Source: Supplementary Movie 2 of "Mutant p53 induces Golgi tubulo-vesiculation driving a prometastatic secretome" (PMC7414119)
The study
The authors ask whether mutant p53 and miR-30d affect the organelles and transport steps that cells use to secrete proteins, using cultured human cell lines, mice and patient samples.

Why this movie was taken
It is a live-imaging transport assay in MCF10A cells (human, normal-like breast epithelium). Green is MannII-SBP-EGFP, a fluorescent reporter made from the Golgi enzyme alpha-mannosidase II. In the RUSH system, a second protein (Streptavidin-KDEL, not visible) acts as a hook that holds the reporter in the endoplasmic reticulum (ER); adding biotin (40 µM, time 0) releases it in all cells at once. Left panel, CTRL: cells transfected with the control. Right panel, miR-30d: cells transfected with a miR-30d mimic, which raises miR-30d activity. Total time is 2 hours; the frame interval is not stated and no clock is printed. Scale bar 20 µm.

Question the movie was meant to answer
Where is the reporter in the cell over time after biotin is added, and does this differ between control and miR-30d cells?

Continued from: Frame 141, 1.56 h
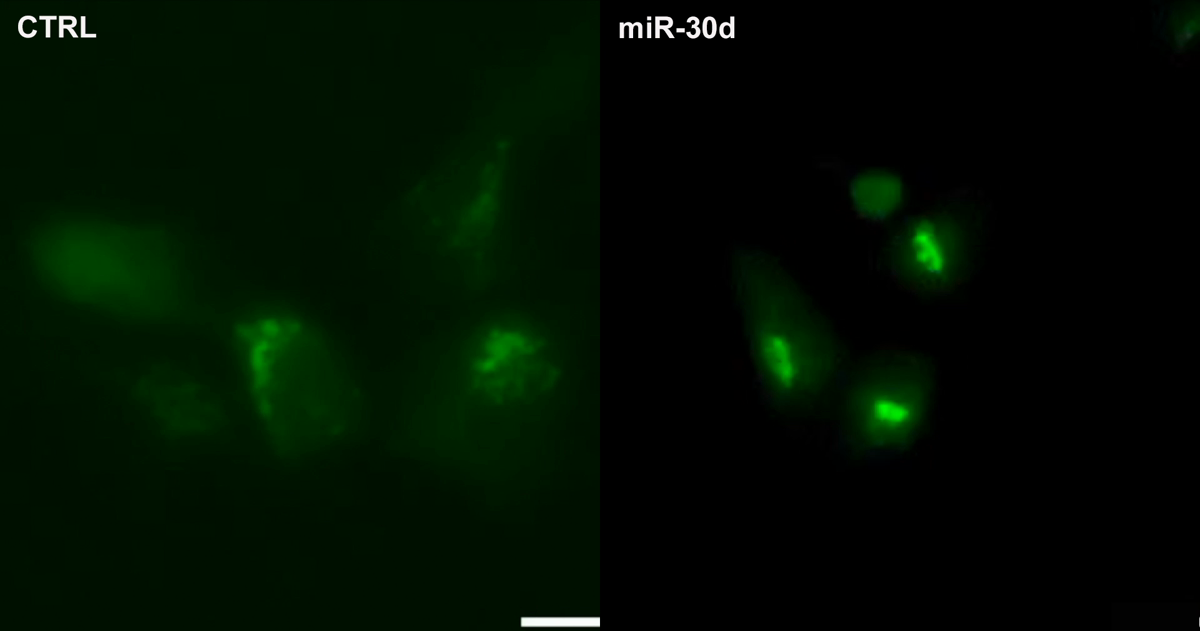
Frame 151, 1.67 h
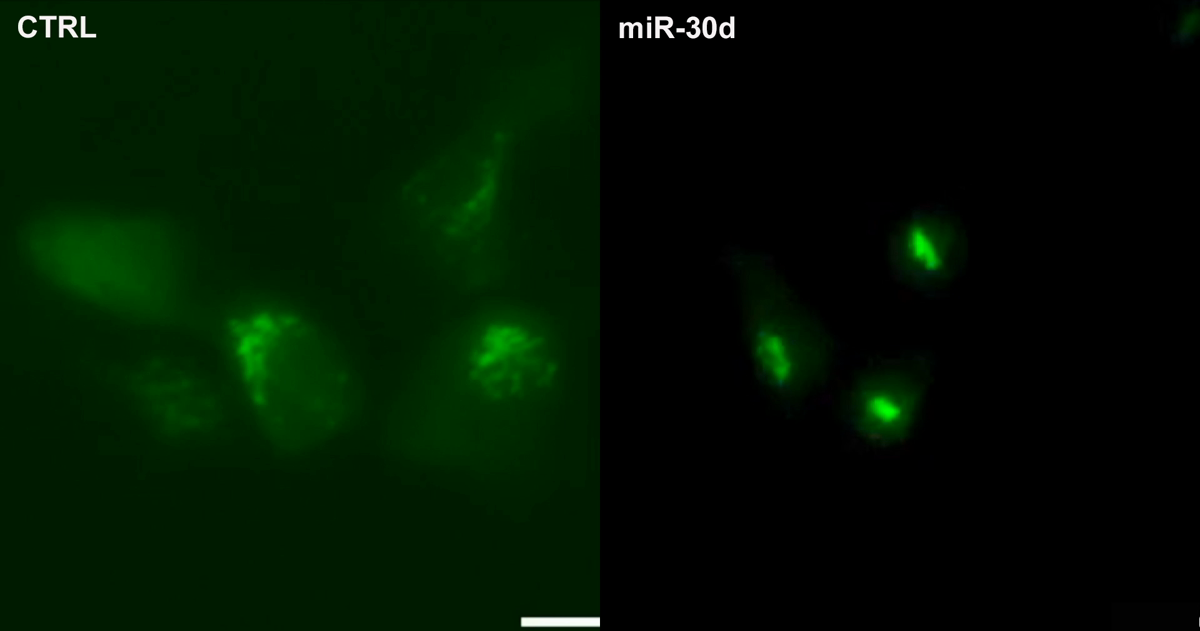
The middle control cell is still drawing MannII-SBP-EGFP into its Golgi, which now stands out at 5–6 times its own cytoplasm, up from 4.5 in the previous interval, and forms a thicker mass at one end of the nucleus with puncta on the far side. The lower right and upper control cells gain slightly. The dim cell below the left one, whose juxtanuclear patch has been mottled since about 0.67 h, now resolves into a loose field of fine granules. That supports reading the patch as a Golgi already loaded and brought into better focus, rather than a late arrival. The left cell stays diffuse even so, which makes incomplete ER export somewhat likelier there, unless it lies at another depth.

The round body beside the upper miR-30d cell is gone, supporting a drifting cell or fragment. That cell's lobes blur back into a rod, while the left cell's Golgi broadens and regains a side strand. Because these shapes keep reversing, tilt or focus explains them better than lasting fusion. In this field the miR-30d Golgi still look compact and the controls spread and granular.

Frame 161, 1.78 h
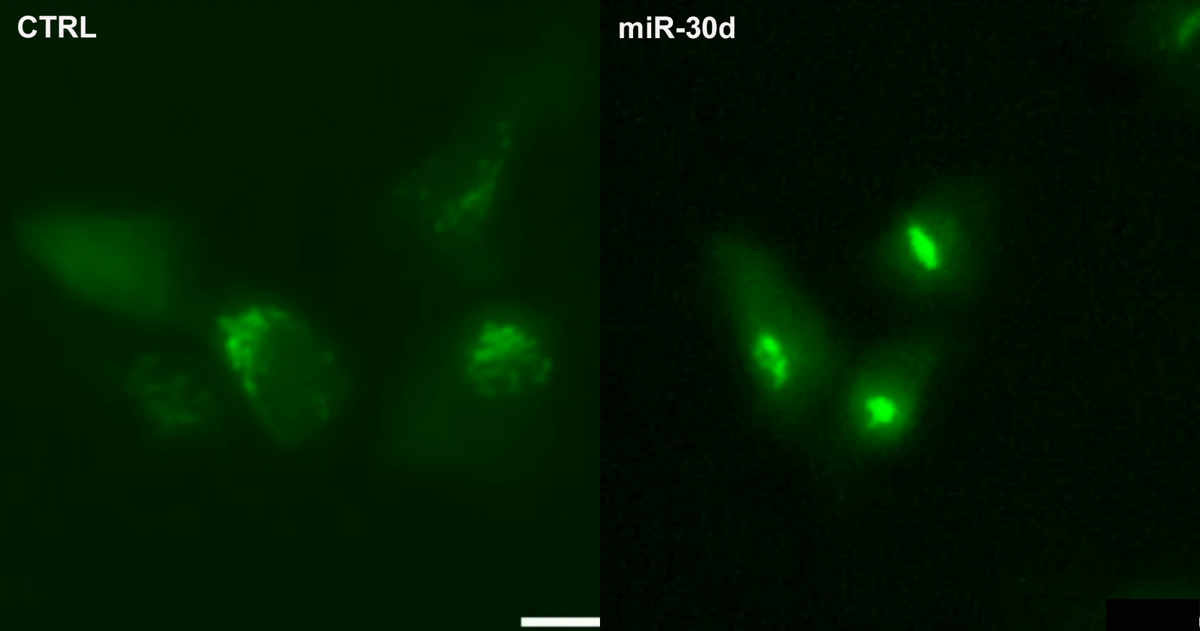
MannII-SBP-EGFP remains concentrated in the Golgi in both conditions. Control Golgi change little in this step, with at most a slight further gain over cytoplasm in the middle and upper cells. The miR-30d panel brightens as a whole, background included, and the tapering bodies of these cells reappear around their Golgi. Some reporter therefore probably remains in the ER even this late, although out-of-focus Golgi light and autofluorescence could add to the haze. That haze is weaker relative to the Golgi than at 1.44 h, the last comparably bright view: the Golgi is now about 5–10 times as bright as its cytoplasm, against 4–8 then, which fits slow continued export. It also means the cells are much larger than they looked at 1.67 h, so the compact Golgi is not simply a product of small, rounded cells.

The left miR-30d cell's Golgi again resolves into strands around a dim gap, the upper cell keeps its rod, and the lower right cell's bar appears as a stubby, irregular cluster. These are probably changes in tilt, focus or brightness. A further cell at the panel's edge shows a short streak within haze, perhaps another Golgi, but it is cut off.

Control Golgi stay granular and spread along the nucleus, and the left control cell is still diffuse.

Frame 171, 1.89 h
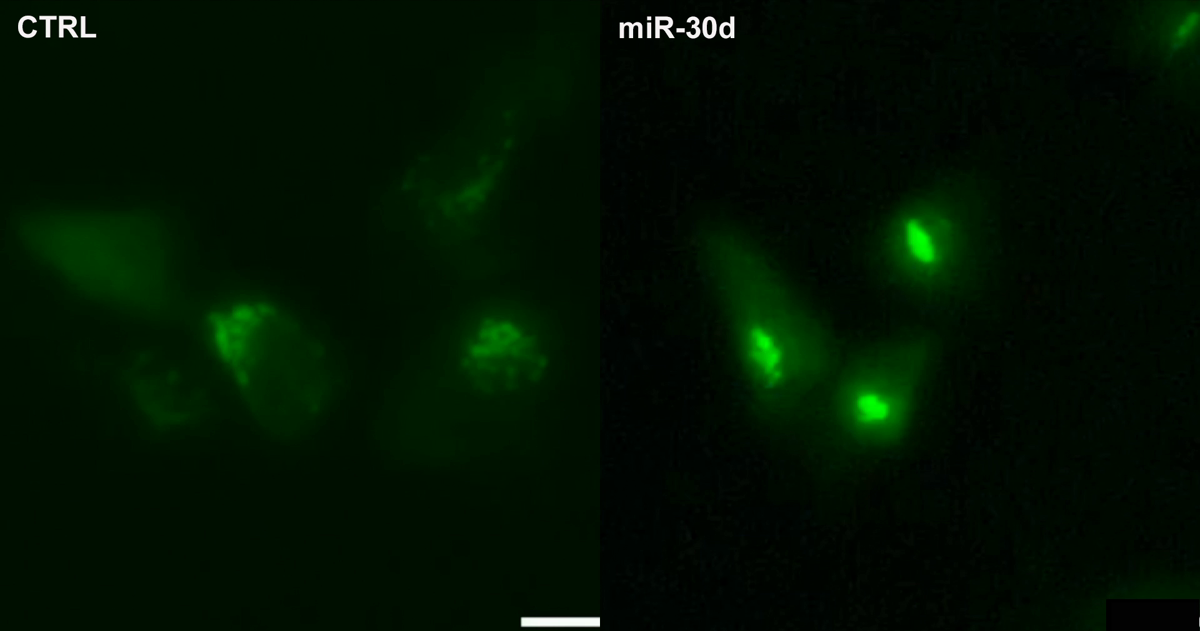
MannII-SBP-EGFP stays in the Golgi as the two-hour assay nears its end, with no clear further delivery in either condition. In the miR-30d cells, haze still fills the tapering bodies, and in the lower right cell it is more distinct although the background has darkened. Because this signal follows the cell outline far from the Golgi, out-of-focus Golgi light cannot explain all of it. Residual or newly made reporter in the ER is more likely, though autofluorescence remains possible.

The left miR-30d cell's strands close into a knobbly body, the lower right cluster looks two-lobed, and a faint arc appears beside the upper cell's rod, perhaps a thin Golgi element. As similar shapes have come and gone before, tilt or focus remains the simpler explanation.

Control cells dim together with their background, but each Golgi keeps its brightness relative to its own cytoplasm, so they are probably not losing reporter. Their Golgi stay granular and spread, and the left cell is still diffuse. Both groups have now mostly levelled off at a high Golgi share, so what separated them was mainly how early the reporter gathered; the shape contrast in so few cells says little about Golgi organisation.

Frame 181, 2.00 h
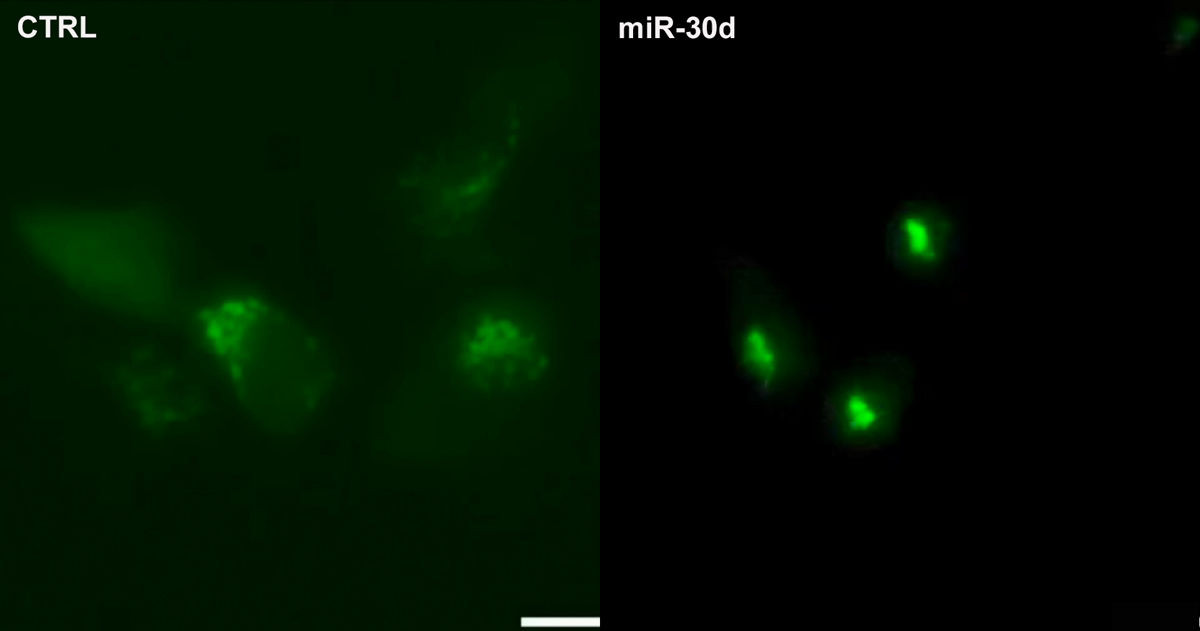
MannII-SBP-EGFP ends the two-hour assay as a Golgi resident in most visible cells, with no clear further delivery. In the miR-30d cells the haze fades along with the background and the edge cell, so ER emptying cannot be inferred. Their Golgi remain short and dense beside the nucleus: the lower right cluster turns more angular and the upper cell's faint arc is lost, both within the range of earlier focus or tilt changes.

Control Golgi stay granular and spread. The middle cell's forms a mesh capping one end of the nucleus, with a strand down its side and a few puncta on the far side, and the dim lower cell's granules reappear. The left cell never shows a Golgi, so its reporter probably remained in the ER, unless its Golgi lies out of focus.

Earlier gathering of reporter in the miR-30d cells is the better-supported difference and makes faster ER-to-Golgi transport plausible. The shape difference is weaker: it runs opposite to the study's GM130 stack, and bright, blurred signal may hide fine structure in the miR-30d Golgi. With so few cells, neither effect is proven.

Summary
These cells hold a Golgi enzyme in the ER until biotin frees it, then sort it to the Golgi as one wave. At 0.00 h MannII-SBP-EGFP is diffuse through the cell bodies, as expected of ER retention. From about 0.2–0.6 h, reporter gathers beside the nucleus in some miR-30d cells, while the bright control cells remain diffuse. miR-30d cells resolve Golgi bodies by 0.67–0.89 h. Two control cells develop juxtanuclear threads from 0.67–0.78 h, and a third follows at 1.00–1.22 h. A fourth, dim control cell shows a patch from about 0.5 h that is mottled by 0.67 h and resolves into granules by 1.67 h, but one control cell stays diffuse to the end. Control Golgi keep gaining on their cytoplasm until about 1.8 h and then level off; miR-30d Golgi gain more slowly after 1.4 h. Reporter stays where it has arrived, fitting a resident enzyme. The movie shows neither COPII carriers nor ER exit sites clearly, so the route between ER and Golgi is inferred from other work.

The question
The movie answers partly. Reporter moves from a diffuse, ER-like distribution to a juxtanuclear Golgi in all three fully visible miR-30d cells and in most control cells, so miR-30d does not block ER-to-Golgi transport. Timing is the clearer difference. At 0.89 h the miR-30d Golgi are about 4–5.5 times as bright as their cytoplasm, against 2.5 or less in the bright controls, from similar values of about 2–3 at 0.33 h; two controls reach about 4 only at 1.22 h. That fits faster transport, as the authors describe for miR-30d elsewhere [PMC7590841]. It is not proven: there are few cells, early control frames are blurred, a dim control cell may gather reporter early, and panel brightness and black level vary. The miR-30d Golgi also look more compact, but this should not be taken as a miR-30d effect. The study's GM130 z-stack shows the reverse, with compact control Golgi and spread, tubular or fragmented miR-30d Golgi. Bright, blurred signal or the choice of cells may explain the conflict.

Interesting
First, control cells respond unevenly to the same release, and one never resolves a Golgi. It may have excess reporter, slow ER export or a Golgi out of focus. I am fairly sure of the diffuse signal, but unsure of the cause. Z-stacks with ER and Golgi markers, and measured reporter and hook levels, would separate these.

Second, the middle control cell's Golgi lies on the side toward which the cell shifts between 1.22 and 2.00 h, as its thin link to the left cell disappears. The shift is about 15 µm, against roughly 5–10 µm in its neighbours. This could reflect migration polarity, but confidence is low because most cells in both panels shift the same general way, so stage drift is possible. Fixed fiducials and a centrosome marker would test it.

Third, cytoplasmic haze persists in miR-30d cells at 1.78–1.89 h, at roughly a tenth to a fifth of Golgi brightness, perhaps from residual or newly made ER reporter. Confidence is moderate to low, given autofluorescence and changing brightness. Cycloheximide, untransfected controls and an ER marker would help.

